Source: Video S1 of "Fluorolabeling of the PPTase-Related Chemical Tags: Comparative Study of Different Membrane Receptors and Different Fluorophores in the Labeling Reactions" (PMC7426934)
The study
The authors test how short peptide tags, which an enzyme (PPTase) links covalently to a dye or biotin, perform for labelling membrane receptors and nerve growth factor for sensitive live imaging.

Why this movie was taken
To view TrkA, a single-pass membrane receptor, carrying the longer ACP tag, for comparison with the smaller S6 tag. A living SHSY5Y human neuroblastoma cell was transfected with ACP-TrkA; the tag was biotinylated, then bound by streptavidin-coated quantum dots (S-Qdot 655). The Qdot signal is shown in red to white on black; no other marker is shown. The methods describe TIRF imaging for Qdot-labelled receptors, which favours signal close to the glass. Single panel, 100 frames, stated total time 10.5 s (about 0.1 s per frame if this is real time). The scale bar is not given for this movie; it is probably 10 µm, judging from the camera pixel size.

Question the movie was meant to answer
Where are the quantum-dot spots, on and around the cell, and what does each do over several seconds?

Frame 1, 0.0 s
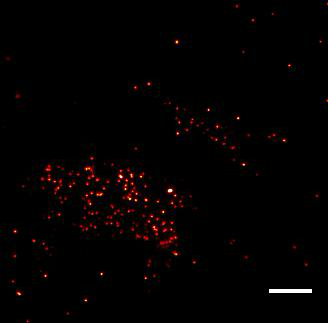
TrkA, the receptor for nerve growth factor, crosses the plasma membrane once. It normally drifts laterally in the membrane, and NGF binding drives its dimeric signalling, slows many receptors and promotes their endocytosis. Here the ACP tag sits on the receptor's extracellular side: PPTase joins a biotin-bearing phosphopantetheine arm to a tag serine, and a streptavidin Qdot binds the biotin. Because enzyme and Qdots do not cross membranes, labelling should start on surface receptors. The movie tests whether tagged TrkA can be followed as individual spots, and whether those spots diffuse, stay confined or stand still.

The neuroblastoma cell presents well over a hundred separate Qdot spots across its glass-facing membrane, spanning roughly 30 µm if the bar is 10 µm, so TrkA is widely dispersed here. A row of spots at one end probably follows the cell margin, though image compression makes the outline unreliable. One much brighter spot near the edge may be several Qdots clustered together, on the surface or in an endosome. A sparser band nearby may be a process or a second cell. Isolated spots elsewhere are probably Qdots stuck to glass, although unseen thin processes could carry some. Mobility cannot be judged from one frame.

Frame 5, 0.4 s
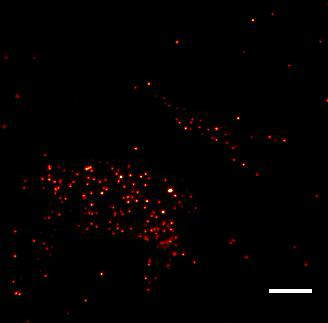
TrkA receptors in this cell appear to be split between mobile and nearly stationary populations. Many spots across the main cell body change their arrangement from one 0.1 s frame to the next, with no shared direction. A tight group near the middle of the cell, for example, loosens within the first 0.1 s. If the bar is 10 µm, the shifts that can be followed are mostly tenths of a micrometre, as expected for single receptors diffusing in the membrane. Crowding and blinking make individual identities uncertain.

Other receptors barely move: the very bright spot near the edge and a bright pair at the upper margin hold position, perhaps held by the cortex, in clathrin-coated pits or by contact with the glass. The narrow end of the cell opposite the very bright spot is mostly held. About three-quarters of its spots at 0.0 s still have a spot within about 0.25 µm at 0.4 s, against about a third on the main body, and the row along its margin keeps its places.

Most isolated spots off the cell stay fixed while brightening, dimming or vanishing, which supports Qdots stuck to glass and blinking. A disappearance is therefore not evidence of endocytosis.

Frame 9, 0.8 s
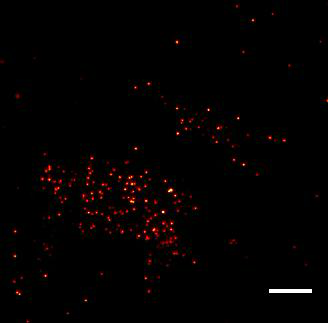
TrkA continues to mix locally in the membrane rather than flow across the cell. Receptors in the central region regroup from frame to frame, and by 0.8 s several Qdots lie close together there. In crowded membrane this is expected from chance encounters. Brief confinement could also do it, but proximity at light-microscope resolution does not show TrkA dimerization.

A second behaviour persists alongside: one bright spot inside the cell's edge stays fixed throughout, as does the very bright cluster, which only dims at 0.8 s, probably as some of its Qdots blink. The pair at the upper margin keeps its site but flickers: one member is missing at 0.5 s, the pair re-forms, and it is dimmer and apparently single by 0.8 s. Members blinking at a held site explain this without any receptor leaving.

The sparser band also contains shifting spots among steady ones, favouring membrane of a process or neighbouring cell over bare glass. Below the cell, an isolated Qdot dims sharply in place, consistent with blinking.

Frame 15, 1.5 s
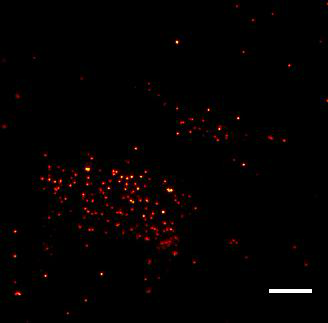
TrkA keeps diffusing locally: Qdots across the cell body regroup in every frame without a common direction, while the bright spot inside the cell's edge stays fixed.

The bright pair just inside the upper margin goes almost dark and comes back. Its site is dim from 1.0 s and nearly dark at 1.2 s, lights again at 1.3 s, and holds its place to 1.5 s, about 0.3 µm from where the pair lay at 0.0 s (if the bar is 10 µm). No comparably bright spot approaches across the membrane, so held Qdots switching back on together explain the return better than a vesicle entering the TIRF field or a Qdot clump landing. The slightly elongated shape suggests more than one Qdot. The frames do not show receptor clustering triggered by NGF.

The older bright cluster recovers by 1.0 s, then dims again by 1.5 s, and the isolated Qdot below the cell brightens again in place; both support blinking. Not every spot off the cell is inert, however: a pair beyond the lower margin changes its spacing repeatedly, with one member still while the other moves, so the mobile Qdot may be on a thin process or loosely attached.

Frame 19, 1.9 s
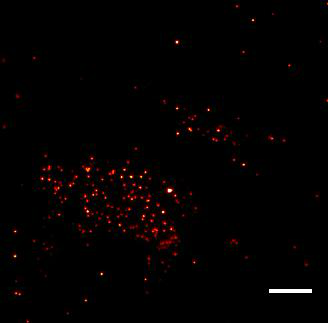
TrkA mobility differs sharply between neighbours on the same membrane. Near the upper margin, three Qdots in a row hold their positions through the interval while receptors just below them rearrange in every frame. This selective arrest argues against whole-cell drift; those receptors are probably held by the cortex, a coated pit or glass contact, though 0.4 s is too short to call it lasting.

The recurring pair at the upper margin remains at its site but dims and changes outline at 1.7 s, then re-forms as a triangular group. That supports several Qdots blinking or jostling in a small area. The older bright cluster also changes, from elongated to compact and intense by 1.9 s, as different members probably switch on.

Below the cell, one Qdot in a narrow file becomes a streak along the file's axis at 1.9 s. It may be a receptor moving within a thin process, although two overlapping Qdots would look similar.

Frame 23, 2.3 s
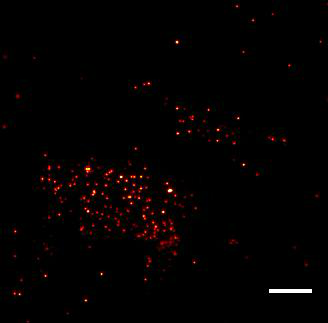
TrkA keeps its mixed mobility. Most receptors on the cell body regroup in every frame, yet a few sites stay put. The three-Qdot row near the upper margin remains recognisable after about 0.8 s. Its middle member dims at 2.0 s, and by 2.3 s it stands at its old place with a second Qdot about 0.5 µm beside it (if the bar is 10 µm). A receptor passing close by, or a neighbour blinking on, could explain that, so all three places remain candidates for lasting arrest. The recurring upper-margin pair also stays at its site, changing from a triangle to a side-by-side pair, which strengthens the case for several Qdots held together.

Between the cell and the sparser band, a faint Qdot about 2 µm from a fixed spot brightens from 2.0 s and shifts slightly. By 2.3 s a second lights beside it, at a place where a steady Qdot had shone until about 1.6 s. The second is therefore probably that Qdot blinking back on, beside a more mobile one that may be loosely attached or riding an unseen process.

Below the cell, the streak separates into two spots at 2.0 s, now favouring overlapping Qdots over one receptor running along a process.

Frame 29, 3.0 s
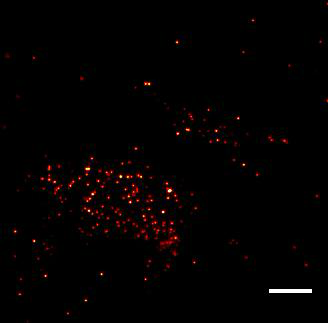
TrkA stays mobile over most of the cell while certain membrane sites keep holding Qdots. Near the upper margin, the row reaches five Qdots at 2.8-2.9 s and begins to bow by 3.0 s. Its ends stay put, about 5 µm apart if the bar is 10 µm, and so does a member midway between them, while the two others shift. Mobile receptors passing among three held Qdots explain this best; the very straight alignment with the pixel rows may be partly a compression effect.

Two groups behave differently. The recurring upper-margin pair keeps its site, turning from a pair to an upright group and back, as for Qdots held together. Farther inside the cell, a bright group at 2.4-2.5 s loosens into a short chain by 2.7 s, so that crowding was brief and needs no stable clustering of receptors.

Below the cell, the loosely attached pair keeps one member still while the other wanders over about 0.5 µm, fades at 2.7 s, returns and is gone at 3.0 s, so movement and blinking both occur. A Qdot beside the cell, bright at 3.0 s, was faint at the same place from 2.7 s and bright there during the first second, so it blinked back on.

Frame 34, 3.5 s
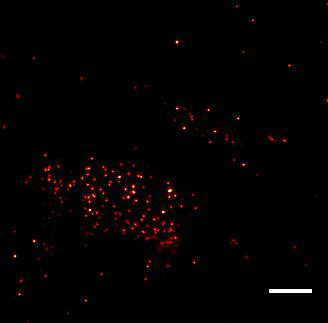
TrkA remains locally mobile, and the upper-margin row now separates held sites from passing receptors more clearly. Its two ends stay put, and the spot midway between them keeps its place until it goes dark at 3.5 s. The two other members leave the line, bowing out of alignment by about half a micrometre between 3.1 and 3.5 s (if the bar is 10 µm). Held Qdots that blink and mobile receptors therefore share the row, and a continuous fibre is less likely.

Deeper in the cell, an upright group disperses by 3.2 s, re-forms at 3.3-3.4 s, then resolves into separate spots at 3.5 s. Receptors may be confined to a zone about 1-2 µm wide, or chance crowding may simply have recurred. The recurring upper-margin pair dims sharply at 3.2 s and brightens again at its site, as blinking predicts.

Between the cell and the sparser band, both members of a bright pair fade almost completely between 3.4 and 3.5 s. Detachment together or movement out of the TIRF field is possible, but so is coincident blinking.

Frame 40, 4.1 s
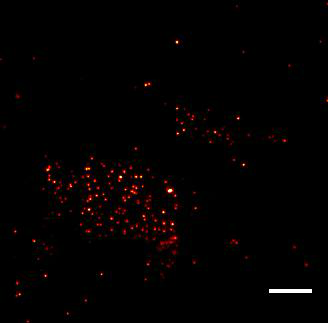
TrkA keeps its mixed mobility, and several sites now recover the Qdots they had lost. The pair between the cell and the sparser band, nearly dark at 3.5 s, has one bright member again at 3.6 s and two from 3.8 s. That argues against the joint detachment I suggested. One member keeps its place while the other swings around it, from end-on-end at 3.8 s to side by side at 4.1 s, within about 1 µm if the bar is 10 µm. Because the partner moves in successive steps, blinking alone does not explain it; a loosely attached Qdot or a receptor on an unseen process fits better.

In the upper-margin row the ends hold, and the midway spot is back at its old place from 3.7 to 4.0 s, as expected for a held Qdot that blinks, while another spot beside it shifts from frame to frame.

The central group tightens at 3.8-4.0 s, then loosens by 4.1 s. Its recurrence in one zone modestly favours confinement. The older bright cluster brightens at 3.6 s and stays intense without moving.

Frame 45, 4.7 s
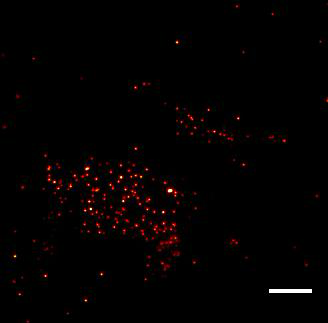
TrkA shows no new behaviour here. Receptors across the cell body keep rearranging locally while the bright spot inside the edge stays fixed, and the central group tightens at 4.2 s and has loosened into separate spots by 4.7 s.

In the upper-margin row, the midway spot keeps the same place from 4.2 to 4.7 s while a second spot next to it drifts by about 0.3 µm (if the bar is 10 µm). That supports a held Qdot that blinks, with another receptor moving beside it. The recurring upper-margin pair shrinks to a dimmer single spot at 4.5-4.6 s and brightens again in place.

Off the cell, one isolated Qdot goes dark at 4.3 s and is back at its site by 4.5 s, a clear blink. To the side, a Qdot brightens as another several micrometres away fades. Both are visible at 4.5 s, so this is not one receptor running along a process. The pair between cell and band tightens, then dims and separates again, consistent with one held and one loosely attached Qdot, plus blinking.

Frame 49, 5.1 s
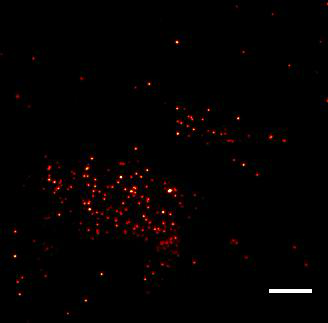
TrkA receptors meet briefly and part again near the cell's side edge, showing diffusion at work next to a held site. Beside the fixed bright spot there, about 1.6 µm away if the bar is 10 µm, a faint Qdot signal brightens and elongates at 4.8 s, stays intense at 4.9 s, then gives way to two dimmer spots about 1 µm apart at 5.0-5.1 s. Two Qdots overlapping and then separating would explain this, though blinking could contribute. An encounter this short does not indicate a stable receptor complex.

The central group tightens again at 5.0-5.1 s, adding modestly to the case for a confinement zone there. In the upper-margin row the ends still hold, while one middle spot sits slightly off the line at 5.1 s, so passing receptors remain possible.

Near the sparser band, a Qdot lights at 4.8 s, about 4 µm from a steady one, and stays put. Its site was last lit at 3.5 s, so it probably blinked back on. Several isolated Qdots dim and recover in place, again consistent with blinking.

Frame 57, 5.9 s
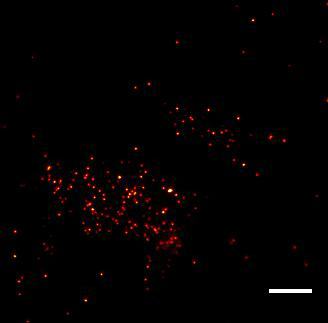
TrkA shows slow movement at a site I had been treating as held. The bright Qdot near the cell's side edge, beside the encounter at 4.8-5.1 s, creeps inward by roughly 0.7 µm in small steps over this 0.8 s (if the bar is 10 µm). Nearby spots do not shift together and the very bright cluster stays put, so cell drift is unlikely. "Fixed" was too strong for this Qdot: it may be a slowed receptor or a loosely tethered one, although a changing overlap with neighbours could mimic part of the shift.

The two Qdots beside it draw close and brighten again at 5.2 s, then stand apart and dimmer by 5.4 s, another brief encounter or blinking.

The central group persists but opens from a tight knot into a looser patch by 5.9 s, compatible with confinement to a zone rather than a stable complex. Near the lower margin, a line of receptors at 5.8 s has broken up by 5.9 s, so it was not a lasting file along a fibre.

Off the cell, a Qdot that was lit at 5.7 s and dark at 5.8 s is bright again in place at 5.9 s, a blink rather than a landing.

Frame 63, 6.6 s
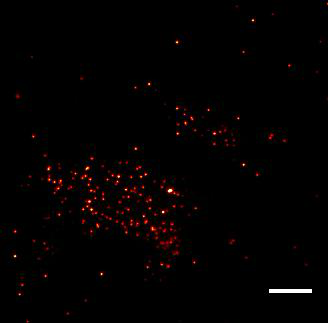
TrkA receptors that had crowded near the middle of the cell spread out again. The knot is still recognisable at 6.2 s, loosens from 6.3 s, and by 6.6 s is a set of separate, dimmer spots. That favours mobile receptors sharing a patch over a stable complex, and leaves confinement there unproven.

Nearer the lower margin, a slanting file of Qdots about 6 µm long (if the bar is 10 µm) can be picked out in most frames, though its members shift or fade. Receptors may be following a cortical fibre or a membrane fold, although chance alignment in a crowded field is possible.

The bright Qdot that crept inward at the side edge now stays put, so its slow movement was followed by arrest.

Below the cell, the far members of the narrow file fade in turn, the outermost by 6.5 s and the nearer one by 6.6 s, while two spots beside its base, already visible at 6.4 s, brighten. No Qdot is seen travelling between them, so blinking or leaving the TIRF field is likelier than receptor transport.

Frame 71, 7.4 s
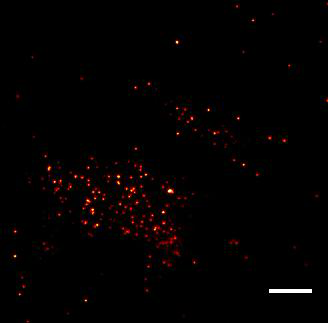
TrkA keeps rearranging over the cell body, and the slanting file near the lower margin does not last. It is clear at 6.6 s, has broken up by 6.9 s and does not re-form by 7.4 s, so chance alignment is now more plausible than a lasting fibre or fold. The central group does regather, tightening at 7.0-7.1 s, opening at 7.3 s and closing again at 7.4 s. Return to the same zone after dispersal modestly favours confinement, though different receptors may be meeting there each time.

Below the cell, the narrow file recovers piecemeal: the nearer far member is back at 6.8 s and dark again at 7.0 s, the base forms a streak at 7.0 s, and both far members are visible from 7.1 s. Their separate timing favours independent blinking over a thin process moving as a whole in and out of the TIRF field.

Off the cell, one bright Qdot fades in place from 6.9 s and stays dark from 7.1 s. That may be a long blink or detachment; nothing here indicates endocytosis.

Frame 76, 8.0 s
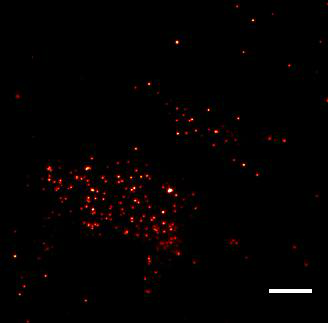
TrkA continues local mixing over the cell body, and the central group opens again. It is tight at 7.4 s, strung out at 7.6 s, and reduced to a close pair with scattered neighbours by 8.0 s. Repeated gathering and loosening still suits mobile receptors sharing a zone, without showing confinement.

The recurring pair at the upper margin, dim at 7.4 s, brightens in place at 7.5 s and holds an elongated double spot to 8.0 s. No bright spot travels into it, so held Qdots switching back on are likelier than receptor recruitment.

Below the cell, the file keeps its base as a short upright streak, while a Qdot about 2 µm to its side (if the bar is 10 µm) shows from 7.6 s and barely moves. Receptors there may lie on a broader strip of membrane than the thin process I proposed, though a Qdot on glass would look the same. Farther out, an isolated Qdot that went dark or nearly so at 7.3 s relights in place at 7.8 s, another blink.

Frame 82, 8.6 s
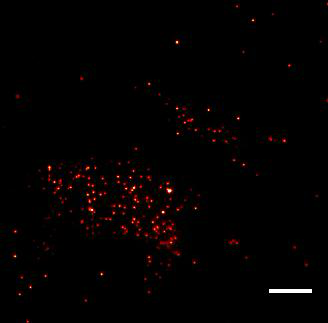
TrkA appears able to diffuse beyond the main cell footprint. To the side of and below the cell, one Qdot steps mostly toward the cell's underside, about 1.4 µm from 8.0 to 8.6 s if the bar is 10 µm, while two nearby Qdots keep their places whenever visible. This fits a receptor on an unseen thin process better than a Qdot stuck to glass, although a Qdot only loosely adsorbed there could wander too.

Below the cell, several Qdots are visible again beside the narrow file from 8.1 s, two of them at places lit until 7.7 s, and they shift slightly. This is compatible with the broader membrane strip proposed at 8.0 s. On the cell body, a compact line of receptors near the lower margin holds at 8.1 s, loosens from 8.2 s and is scattered by 8.6 s, another short-lived grouping.

The isolated Qdot below the cell that went dark at about 7.1 s returns to the same site, faintly at 8.1 s and brightly at 8.6 s. It had blinked for about 1.5 s rather than detached.

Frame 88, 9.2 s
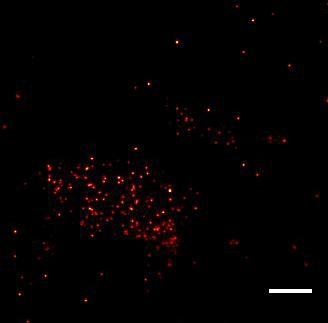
TrkA keeps mixing locally, while one lower corner of the cell remains crowded with receptors. Qdots there overlap in a short band about 3 µm long (if the bar is 10 µm), which persists from 8.6 to 9.2 s, as it has since the start, while the spots around it rearrange. Individual spots in this corner are dimmer and less sharply resolved than those on the cell body. That gives no support to membrane pressed especially close to the glass; a fold or curled edge lying partly above the focal plane, or simple overlap in a dense patch, fits better. Within the strip below, one Qdot beside the narrow file brightens by 9.0 s near its old position, and most file members fade by 9.2 s.

Deeper in the cell, a bright group draws into a chain at 8.9-9.0 s and opens again by 9.2 s, so receptors still gather only briefly.

The very bright cluster shrinks to a compact spot at 9.2 s, probably as several Qdots go dark, although compression may contribute. Below the cell, the Qdot that brightened at 8.6 s alternates between dim and bright in place, which strengthens the case for blinking over landing.

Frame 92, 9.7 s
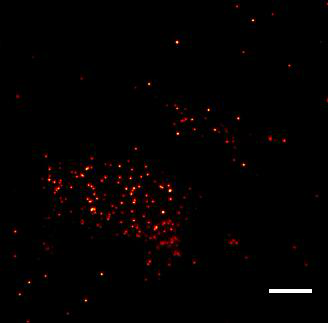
A long-held TrkA site inside the cell brightens while mixing continues around it. In the half of the cell away from the very bright cluster, a short streak of Qdots lies at 9.2 s on the place of the bright Qdot that crept inward before 6 s and then stayed. By 9.3 s it is an intense compact spot. It holds its place to within about 0.3 µm (if the bar is 10 µm) through 9.5 s, then looks like two touching spots by 9.7 s. Other receptors overlapping the held one, or several Qdots switching on together, would explain this; a labelled vesicle is possible, but no spot is seen moving inward.

At the crowded lower corner, the short band persists, and a Qdot group beside it brightens at 9.3 s and stays. It was lit at the same place at 8.6 s and only faint at 9.2 s, so blinking is likelier than new receptors arriving.

In the sparser band, one Qdot brightens at 9.3 s and stays put. Off the cell, Qdots vanish, return or brighten in place, again as blinking predicts.

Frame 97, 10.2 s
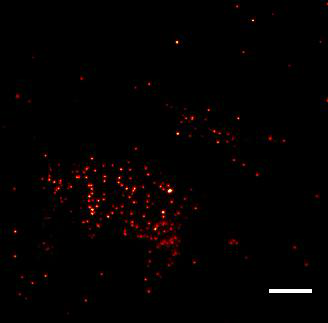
TrkA receptors crowded inside the cell now spread apart. The compact spot that formed at 9.3 s becomes an upright group at 9.9 s, stays elongated at 10.0 s, and by 10.2 s is a chain of smaller spots, one of them still at the long-held site. This shows that several Qdots lay there and weakens the idea of one labelled vesicle; other receptors separating from the held one explain it best, although blinking may contribute.

The very bright cluster regains intensity from 9.8 s without leaving its site, as expected when held Qdots switch back on. The crowded lower corner also persists. In the strip below it, a Qdot lights at the far end at 9.8 s and stays there through 10.2 s. Nothing is seen travelling out to it, and the same place was lit at 9.3-9.4 s, so it probably blinked back on.

Off the cell, one Qdot dims, recovers and dims again in place. To the end, TrkA shows local mixing beside held sites, with no endocytosis demonstrated.

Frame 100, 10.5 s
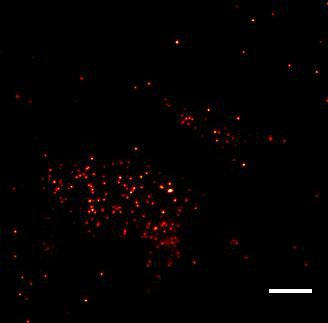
TrkA receptors keep regrouping locally to the last frame. In the half of the cell away from the very bright cluster, the chain of Qdots seen at 10.2 s changes again: its lower part tightens at 10.4 s, then opens into several neighbouring spots by 10.5 s. Farther into the cell, scattered Qdots gather into a patch about 2 µm wide (if the bar is 10 µm) by 10.4-10.5 s. Chance meetings of diffusing receptors or brief confinement both fit, and neither shows signalling dimers.

Two Qdots beside the very bright cluster brighten close to their earlier positions while the cluster stays put, so blinking is likelier than recruitment.

The far-end Qdot in the lower strip is bright at 10.3 s and almost gone by 10.5 s without moving away, at a place that has lit and faded before. A bright spot at the edge of the sparser band disappears at 10.4 s; it also went dark at 10.1 s and returned a frame later. Blinking is therefore the likeliest cause of both losses, though no frames are left to test for return. Endocytosis remains undemonstrated.

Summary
TrkA, the NGF receptor, carries an extracellular ACP tag here. PPTase attaches biotin to the tag and a streptavidin Qdot binds it, so the movie mainly reports surface receptors close to the glass. From 0.0 to 10.5 s, receptors over most of the cell regroup between frames with no shared direction and no measurable drift of the field, as expected for lateral diffusion. On the main body only about 30% of spots still have a spot within 0.25 µm (assuming a 10 µm bar) after 1 s, against nearly 80% off the cell. Knots form and open repeatedly (for example 3.3-3.5, 5.0-6.6, 7.0-8.0 and 9.3-10.2 s), which suits brief encounters or confinement rather than stable complexes. The central zone nevertheless holds about twice as many spots as typical membrane throughout.

Other Qdots hold their sites throughout, including the very bright cluster, a single spot inside the edge and a pair at the upper margin that repeatedly dims and relights. One held-looking Qdot crept about 0.7 µm from 5.1 to 5.9 s, then stopped.

Nearly all off-cell losses and gains that could be checked happened at fixed sites lit at other times, including one Qdot dark from about 7.1 to 8.5 s apart from a faint flicker. Blinking explains them without landing or detachment. Neither NGF signalling nor endocytosis is shown.

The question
The movie answers this largely in outline. Qdots are dense on the main cell, fewer on the sparser band (a process or second cell), and scattered beyond both. On the main body most are mobile and some are held. On the sparser band mobile and steady Qdots mix. Most off-cell spots stay fixed and blink, suggesting Qdots on glass; a few move. In earlier work on Qdot-labelled ACP-TrkA in the same cell line, most resting receptors moved at about 0.5 µm²/s and only about 4% were nearly immobile [PMC4307343]. Held spots look commoner here, which could include Qdots stuck to glass beneath the cell: the steadiest on-cell spots jitter no more than those on bare glass. Crowding, blinking, compression, the missing outline and a frame interval inferred only from the stated duration prevent reliable diffusion coefficients or immobile fractions.

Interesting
1. Held sites are commoner at the cell end farthest from the very bright cluster. About 60% of spots there still have a spot at the same place after 8.5 s, against 10% on the main body. Adhesions or cortex may restrain TrkA there, or Qdots may touch glass. Confidence in the pattern is high, in the cause low. Sparser labelling with tracking, a paxillin or clathrin marker, and actin disruption would test this.

2. A dense band at one lower corner is present throughout. Its spots are dimmer and less sharp than elsewhere on the cell, so a fold or curled edge is likelier than membrane pressed to the glass, though overlap contributes. A zone that retains receptors remains possible. A membrane dye imaged in TIRF and widefield, plus bleaching and recovery of a dye-labelled ACP tag, would separate local membrane amount from retention.

3. Some Qdots beyond the visible footprint move. One can be followed, with blinks, over about 4 µm from 4.7 to 10.2 s (assuming a 10 µm bar), between neighbours that stay still. That is too far for a short molecular tether, so an unseen thin process carrying TrkA is plausible; a Qdot hopping over the glass is the alternative. Confidence is moderate. A membrane dye and untransfected or no-PPTase controls would help decide.

